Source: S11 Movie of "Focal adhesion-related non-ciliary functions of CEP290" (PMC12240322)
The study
The authors work with mIMCD3 cells (mouse kidney inner medullary collecting duct line) grown in serum-containing medium so that almost all lack primary cilia. They compare wild-type cells with two CRISPR Cep290 knockout lines to ask what CEP290, a centrosomal and ciliary protein, does outside the cilium.

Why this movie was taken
It is the wild-type recording in a set of three; the other two show the knockout lines. Cells transiently express EB3-EGFP (green), a protein that tracks the growing plus ends of microtubules. There is one panel and one colour. Each frame is an orthogonal projection of a confocal (LSM900 Airyscan) stack of 5 slices, 0.336 µm apart. 207 frames cover about 10 min, roughly 2.9 s apart. The printed clock runs from about -3:52 to 6:05 min; the paper does not explain its zero, and no treatment during filming is mentioned. Scale bar 5 µm.

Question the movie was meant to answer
How do EB3-EGFP spots move in a wild-type cell, and how fast?

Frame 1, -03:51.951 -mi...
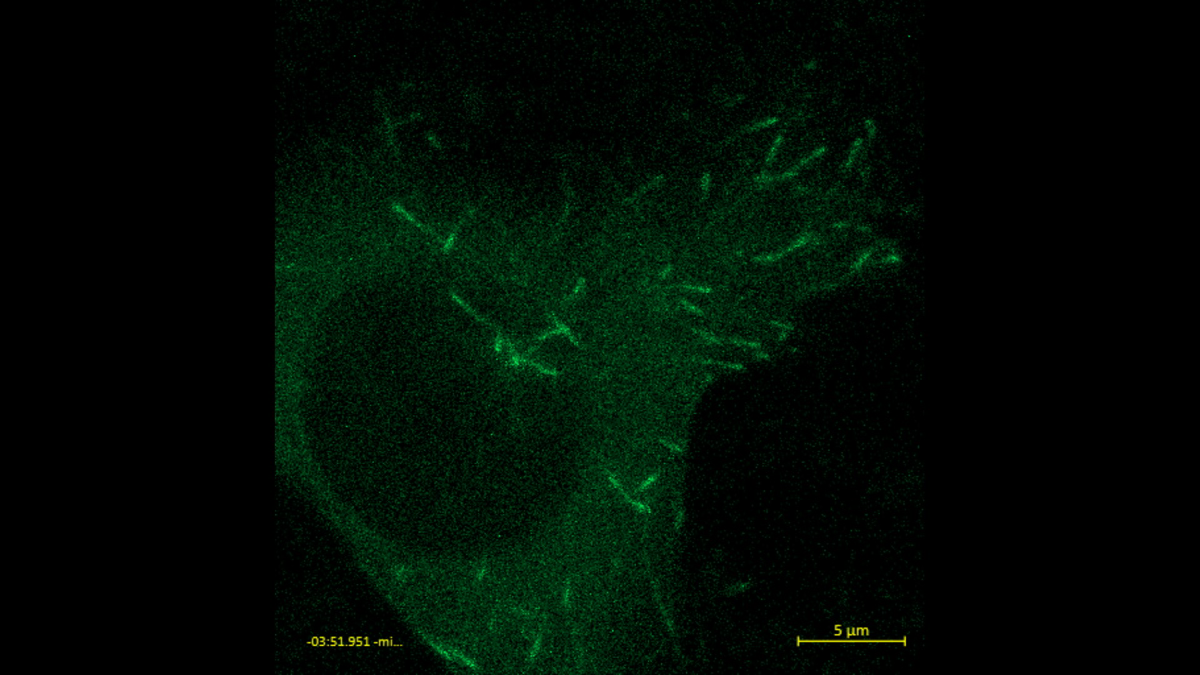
This is a living kidney epithelial cell whose microtubules are being read out only where they grow. In other systems, EB3 binds the freshly polymerised tubulin lattice behind a growing plus end and lets go as GTP hydrolysis matures that lattice, so each growing end carries a comet and a pausing or shrinking end loses it. Comet displacement therefore gives polymerisation speed, while comet length reflects both that speed and how long the binding sites last. As the wild-type reference, this cell sets the normal growth against which loss of CEP290, a centrosomal protein, can be judged without a cilium.

Dozens of microtubules already appear to be growing: EB3 forms separate streaks about 1–3 µm long above a haze of unbound EB3-EGFP in the cytoplasm, while the nucleus stays dark. Several streaks meet at a brighter cluster lying in a notch of the nuclear outline, where the haze is nearly as strong as in open cytoplasm. This is probably the centrosome, seated in a pocket beside or over the nucleus, though projected microtubules could simply cross there. In the broad protrusion, most comets lie roughly along its long axis, and one near the opposite margin runs parallel to the cell edge, suggesting that cell shape guides the array. Direction and speed cannot be read from a single frame; many tips in the protrusion are probably heading outward.

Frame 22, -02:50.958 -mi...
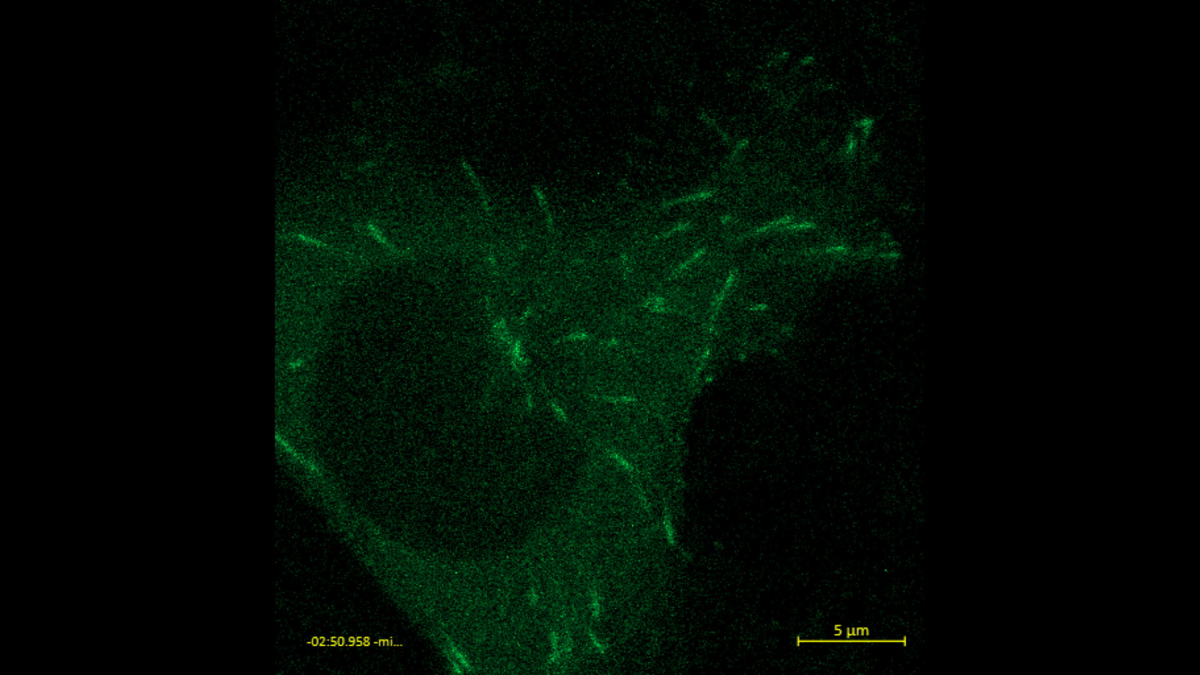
The microtubule array renews its growing ends while keeping its overall layout. Over this minute the separate EB3 comets have been replaced by others, but the bright cluster beside the nucleus has stayed in place, with short comets repeatedly pointing away from it. That argues against a chance crossing of microtubules and strengthens its identity as the centrosome, though without a centrosome marker some ends may come from nearby non-centrosomal sites. A few outward-moving comets can be matched tentatively, giving roughly 0.1–0.3 µm/s; denser tracking is needed for a reliable speed.

New tips still populate the protrusion and the cytoplasm around the nucleus, so growth is widespread rather than polarised to one side. Comets again follow the cell margins, and a string of them extends from the concave edge toward the protrusion, probably because the cortex deflects growing ends or existing microtubules guide them. The cell outline barely changes, so this turnover occurs without net extension.

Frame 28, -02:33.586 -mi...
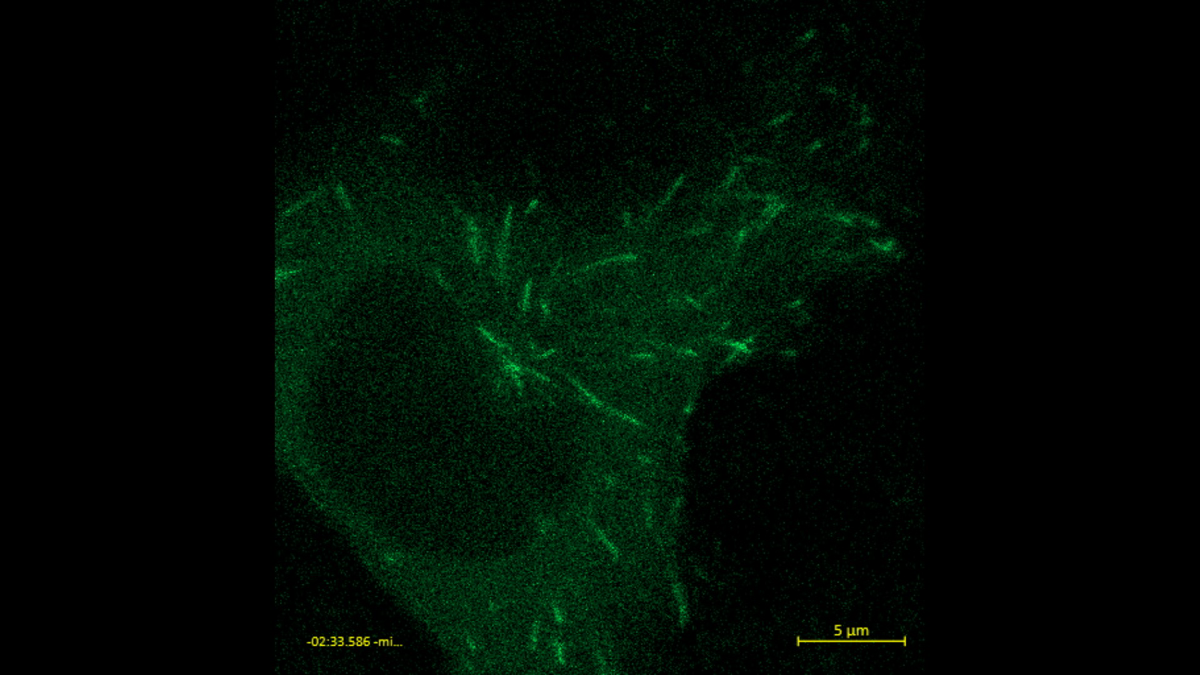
The cell is building microtubules outward from the region beside its nucleus, and individual plus ends can now be followed. New EB3 comets leave the bright cluster in several directions: one heads toward the upper margin, one curves toward the protrusion and another crosses toward the concave edge. This sustained emergence strengthens the centrosomal reading, although some tips may be regrowing on older microtubules rather than newly nucleated.

These comets advance steadily over 9–17 s at about 0.25–0.3 µm/s (15–18 µm/min), toward the fast end of the earlier 0.1–0.3 µm/s range. They are the brightest and most isolated tips; others, especially near margins, advance at half that speed or less, so these three should not be taken as typical. Projection also hides vertical movement, so true speeds may be slightly higher.

A second comet follows the one crossing toward the concave edge along nearly the same path, probably because an existing microtubule or bundle guides it. The string beside the concave edge also moves into the protrusion, confirming outward growth there.

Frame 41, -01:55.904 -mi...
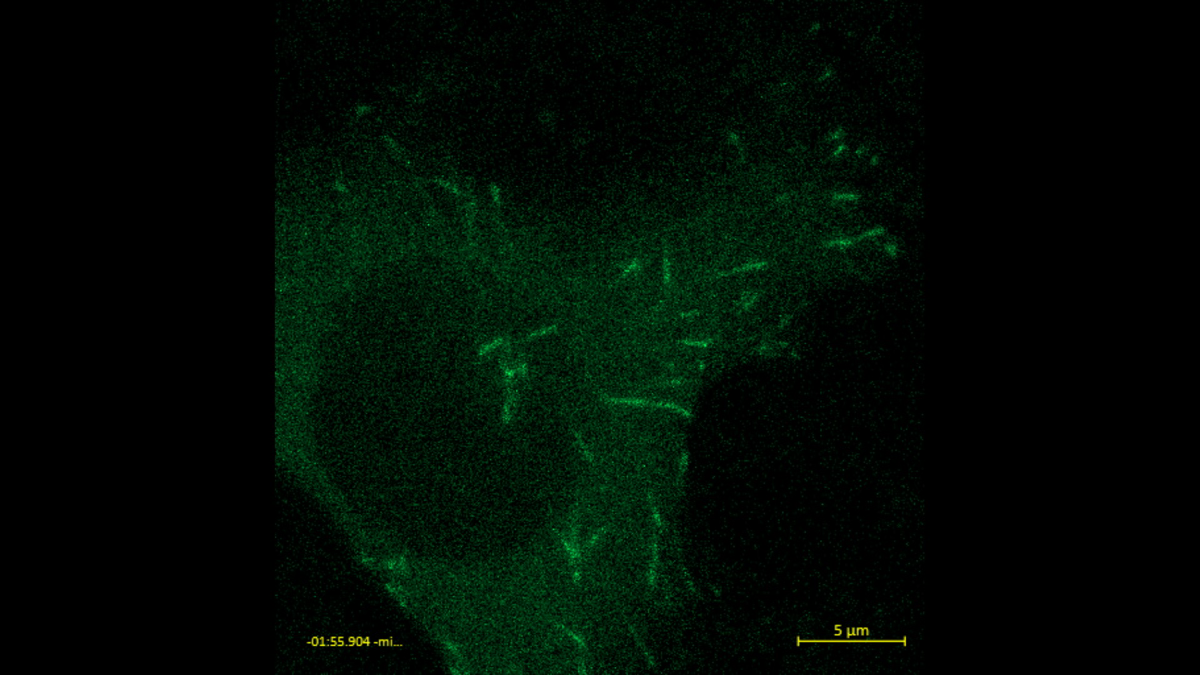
The cell edge is now redirecting growing microtubules. Plus ends that left the centrosomal cluster crossed to the concave edge, where EB3 comets converged and then pointed along the margin, away from the protrusion. More comets later ran parallel to that edge, and another long one now meets it with its tip bending the same way. This strengthens cortical deflection over guidance by older microtubules alone, although both probably contribute. The latest comet advanced at about 0.3 µm/s while approaching but barely moved over the last 6 s, perhaps because the edge resists growth. A second comet behind it on the same path could disguise the leading tip's fate.

In open cytoplasm, a comet heading into the protrusion held about 0.3 µm/s for 12 s, supporting the earlier range. The cluster still emits tips, but fewer radiate from it now than at the start of this interval. Nucleation or regrowth there may come in bursts, or tips may have left the imaged slices.

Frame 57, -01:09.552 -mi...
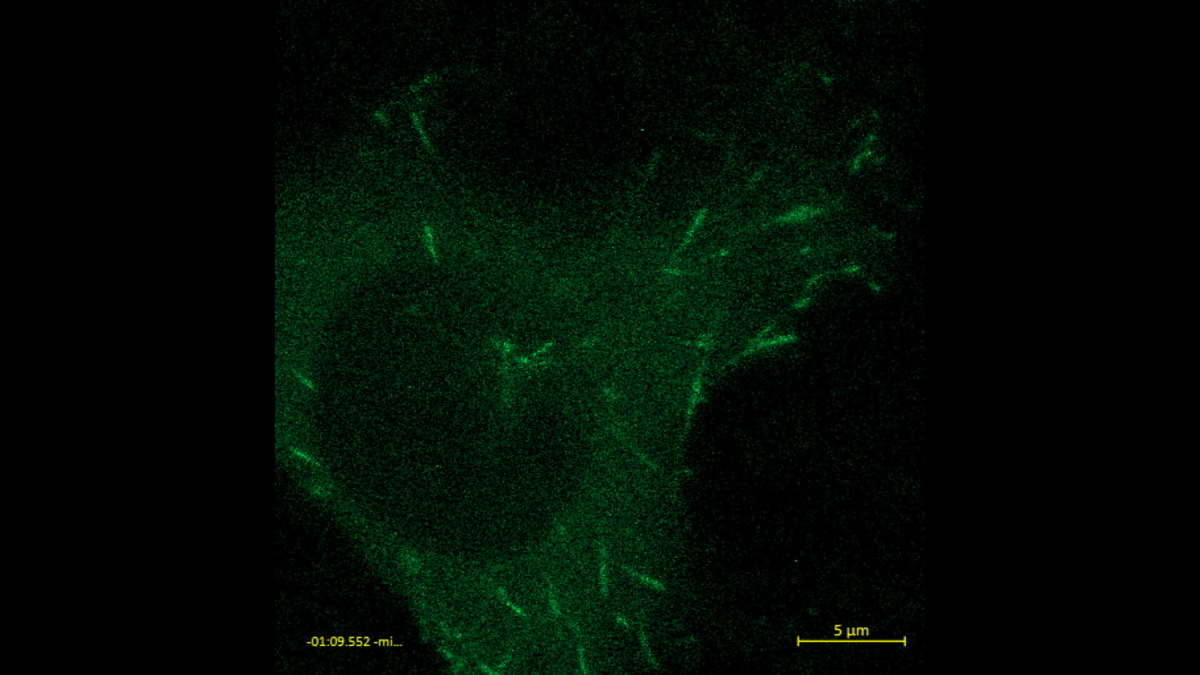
The centrosomal region is sending out microtubules in pulses. EB3 comets crowd the cluster about 9 s into this interval, thin out as those tips travel away, then reappear as a short radial spray near -1:18. This favours the burst-like emission suggested earlier, since tips are seen leaving across the cell. Loss from the imaged slices may still contribute, and nucleation cannot be told from regrowth.

Two plus ends from the first pulse grow nearly side by side across the nuclear region to the upper margin at about 0.25–0.3 µm/s, consistent with earlier speeds. Their shared route suggests a common bundle or track. Only one is clear there now, so the other probably paused, depolymerised or left the slices.

At the concave edge, comets converge and line up along the curve toward the protrusion, whereas earlier ones turned away from it. The edge therefore seems to guide growth either way, probably according to each microtubule's angle of approach. The outline still holds its shape.

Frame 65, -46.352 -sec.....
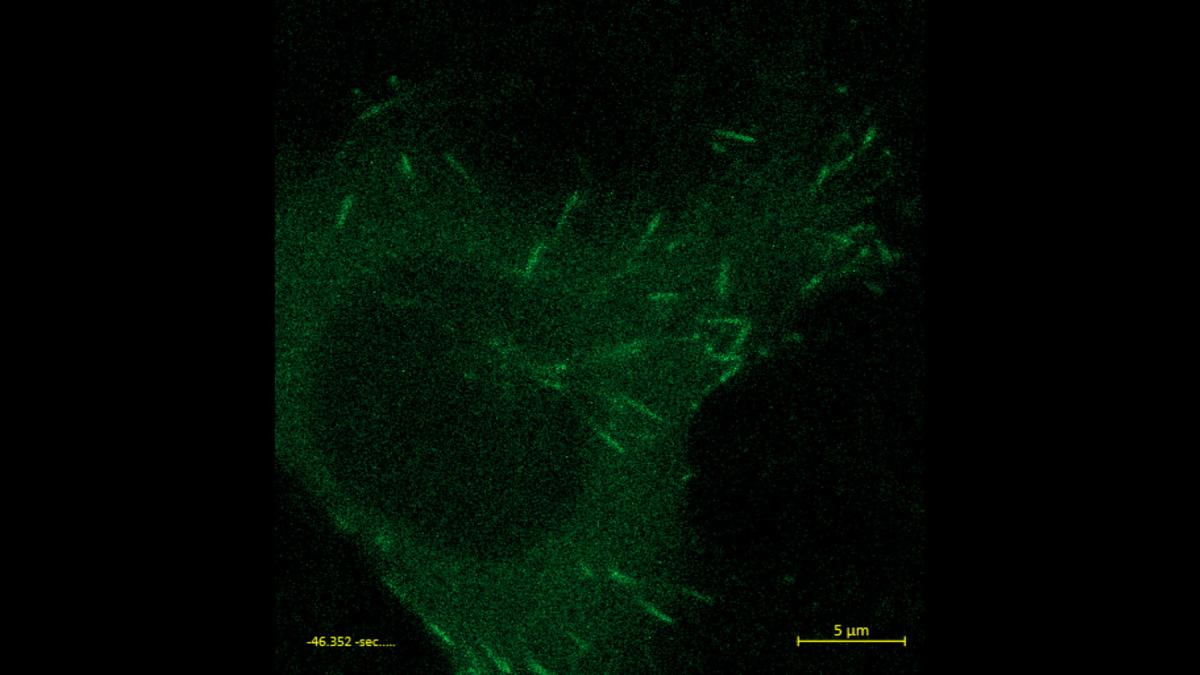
The centrosomal region fires another pulse, and this one can be followed to its destinations. EB3 comets gather at the cluster from about -1:01, form a radial spray by -0:55 and then leave it sparse as tips spread outward. With the earlier sprays, this supports intermittent emission, though too few pulses are visible to claim a rhythm, and regrowth remains as possible as nucleation.

Several plus ends follow one another toward the upper margin between nucleus and protrusion, as expected if older microtubules form a shared track. The leader starts near 0.35 µm/s and falls to about 0.25 µm/s as it nears the margin, then its comet disappears while a follower keeps to about 0.3 µm/s. The leader probably stopped growing or underwent catastrophe at the edge, unless it left the slices.

Other tips stream toward the concave edge, where comets now cross at sharp angles. Nearby, at least one grows away from that edge into the cytoplasm, so contact does not commit every microtubule to the margin.

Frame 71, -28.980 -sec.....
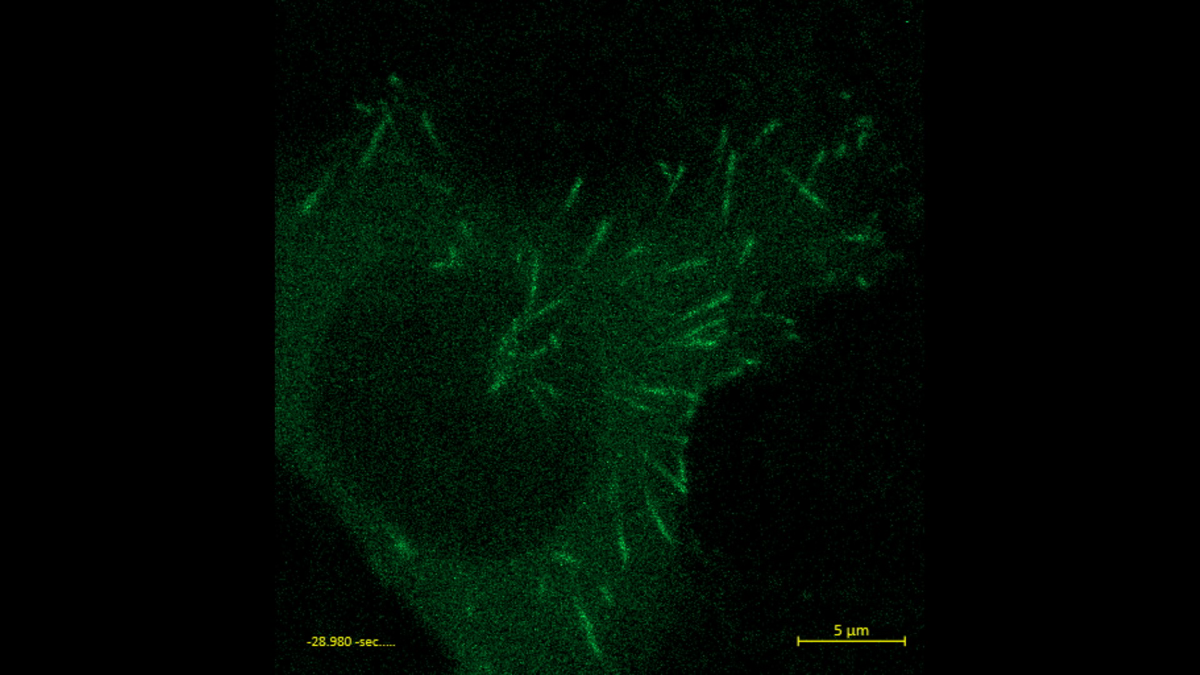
The centrosomal region launches another cohort of microtubules while the previous one reaches the periphery. A small EB3 focus over the nucleus stays sparse until about -0:38, then builds into a spray by -0:29, with its longest comets heading toward the upper margin and shorter ones pointing elsewhere. Sprays near -1:18, -0:55 and now hint at a spacing of about 25 s, though three are too few to establish a rhythm. A shared trigger for nucleation or regrowth is possible, but neither is resolved here.

Ahead of this spray, plus ends fan out between nucleus and concave edge. Some form a near-parallel sheaf toward the protrusion, while others bend down the margin or grow past the nucleus into the opposite cytoplasm, so both routes are supplied at once.

One comet crossing the protrusion's base holds about 0.25–0.28 µm/s for the whole 17 s. Another reaches the concave margin, stalls for about 6 s and fades, consistent with growth ending at the cortex.

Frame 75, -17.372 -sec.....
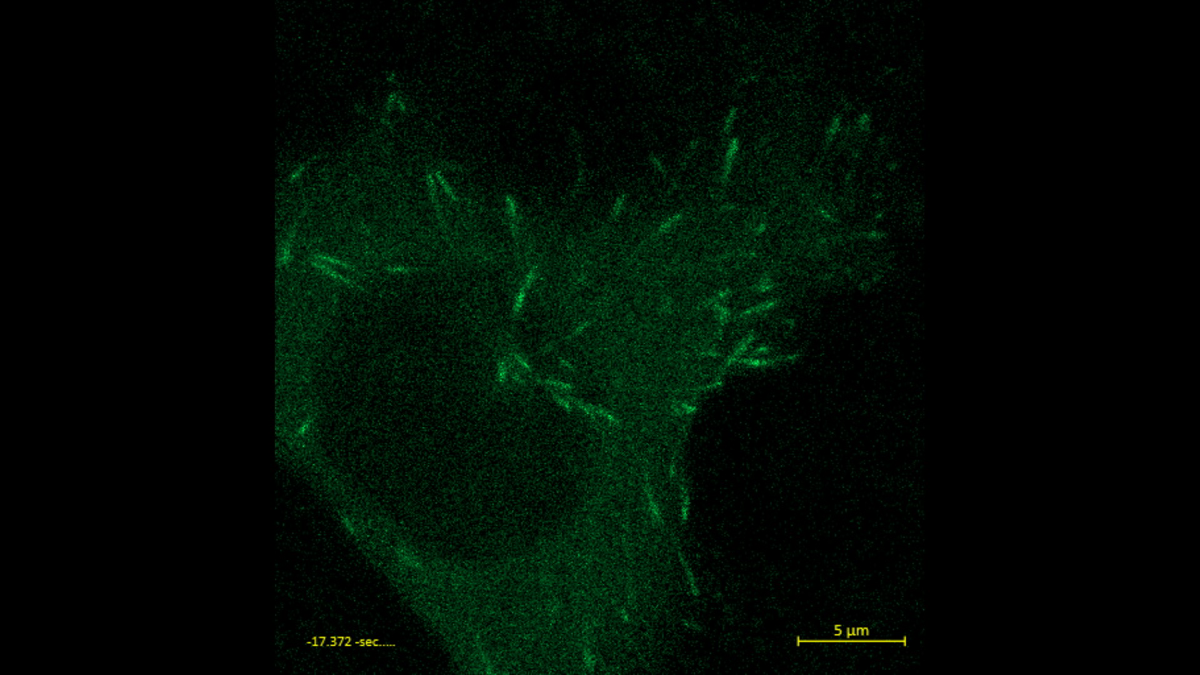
The centrosomal region is still in the pulse that began near -0:38, now sending its tips mainly as a file toward the concave edge. EB3 at the cluster never cleared after the spray at -0:29: it keeps rising to about -0:23, and by -0:20 an almost continuous line of successive tips leaves it, spreading apart as they advance at roughly 0.3–0.4 µm/s. One pulse can therefore last about 20 s and change direction as it runs. The shared path again suggests guidance by an existing bundle.

Plus-end speed depends on where the tip is. A pair skirting the nucleus toward the far cytoplasm holds about 0.25 µm/s, whereas a tip nearing the upper margin manages only 0.15–0.2 µm/s. Another, following the concave edge into the protrusion's base, drops from about 0.3 µm/s to almost none over the 12 s. Cortical resistance could explain this, but upward tilt would also shorten projected movement. Slowing does not always follow edge contact: a tip running down the opposite arm of that margin still advances at about 0.2 µm/s.

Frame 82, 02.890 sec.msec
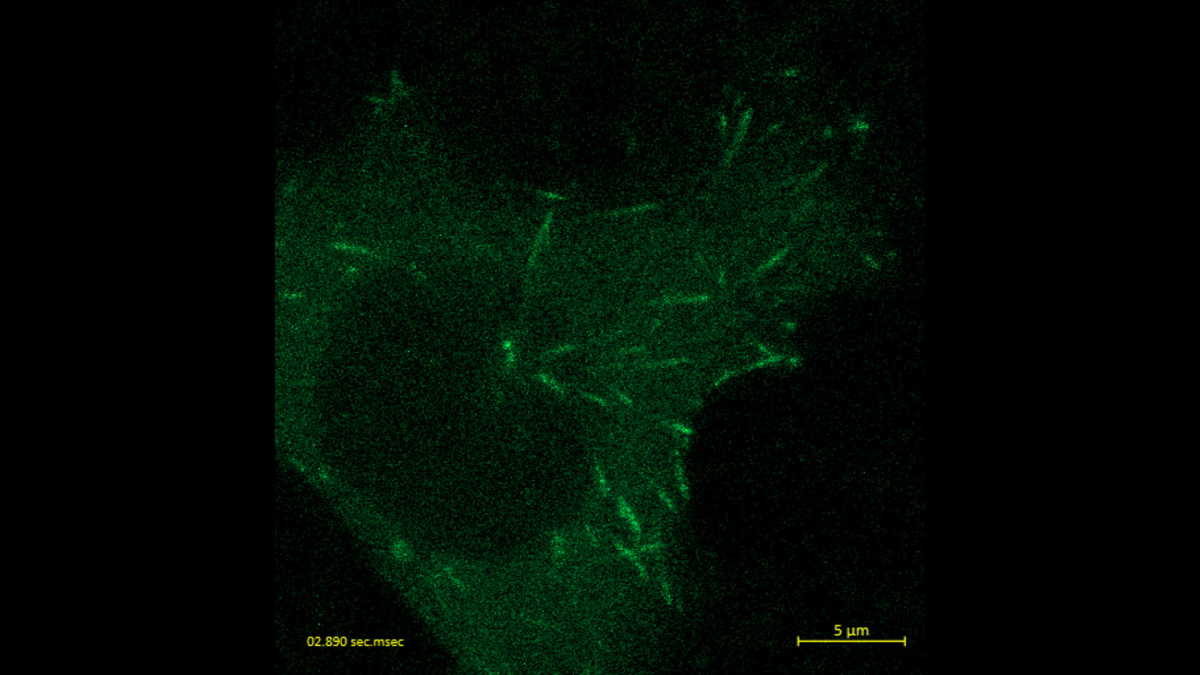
The centrosomal region sends out another cohort, this time fanned mainly toward the protrusion. EB3 comets radiate from it at -14 to -12 s, become a sheaf of short, diverging streaks on its protrusion side by -3 s, and leave it almost bare at zero. Two compact foci then appear there by 3 s; they may be tips starting out or EB3 held at the centrosome itself. The favoured direction therefore shifts between pulses, possibly according to where older microtubules offer tracks.

Growth in open cytoplasm is steady: one tip entering the protrusion averages about 0.3 µm/s over 9 s. Tips following the upper margin are slower, about 0.2–0.25 µm/s for one and 0.15 µm/s for another, yet both keep growing along it. Margin contact thus slows some ends without stopping them.

Many comets now occupy the neck between nucleus and concave edge, probably including tips from the earlier file. Another curves along that edge into the protrusion at roughly 0.3 µm/s. Growth shows no obvious change as the clock crosses zero.

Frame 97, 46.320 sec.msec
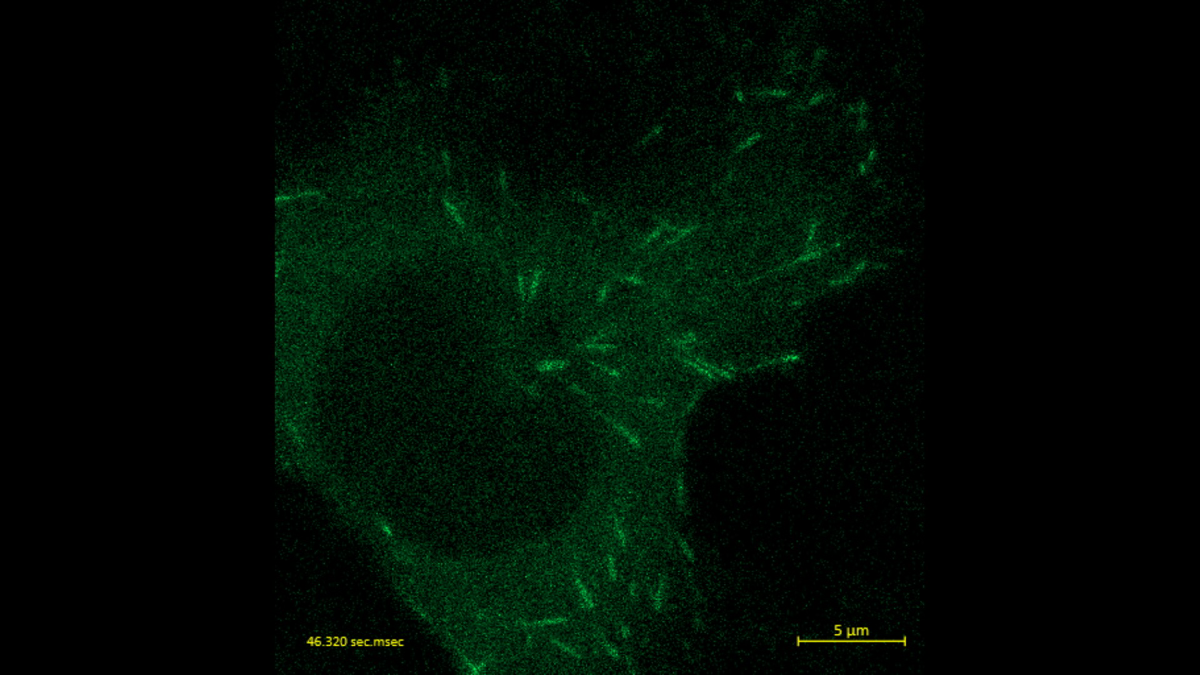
The two compact foci at the centrosomal region now look more like microtubules starting out than EB3 held there: by 12 s elongated comets radiate from that spot, and by 23 s it is almost bare. Another cohort leaves at about 32 s as a close-packed group toward the protrusion, and new comets fan out again by 46 s, so emission remains intermittent.

Earlier cohorts meanwhile travel through the cell as waves. The crowded neck beside the concave edge empties as its tips grow past the nucleus, where they form a near-parallel fan by 17 s. In the protrusion, comets gather along the distal margin at 17–32 s, then become sparser there, probably as growth ends at the cortex.

One tip crossing the neck averages about 0.3 µm/s over 12 s before merging with the margin; another probably grows away above the nucleus at a similar rate, with a follower on its path. At the concave edge, arriving tips still diverge both ways, supporting guidance set by approach angle.

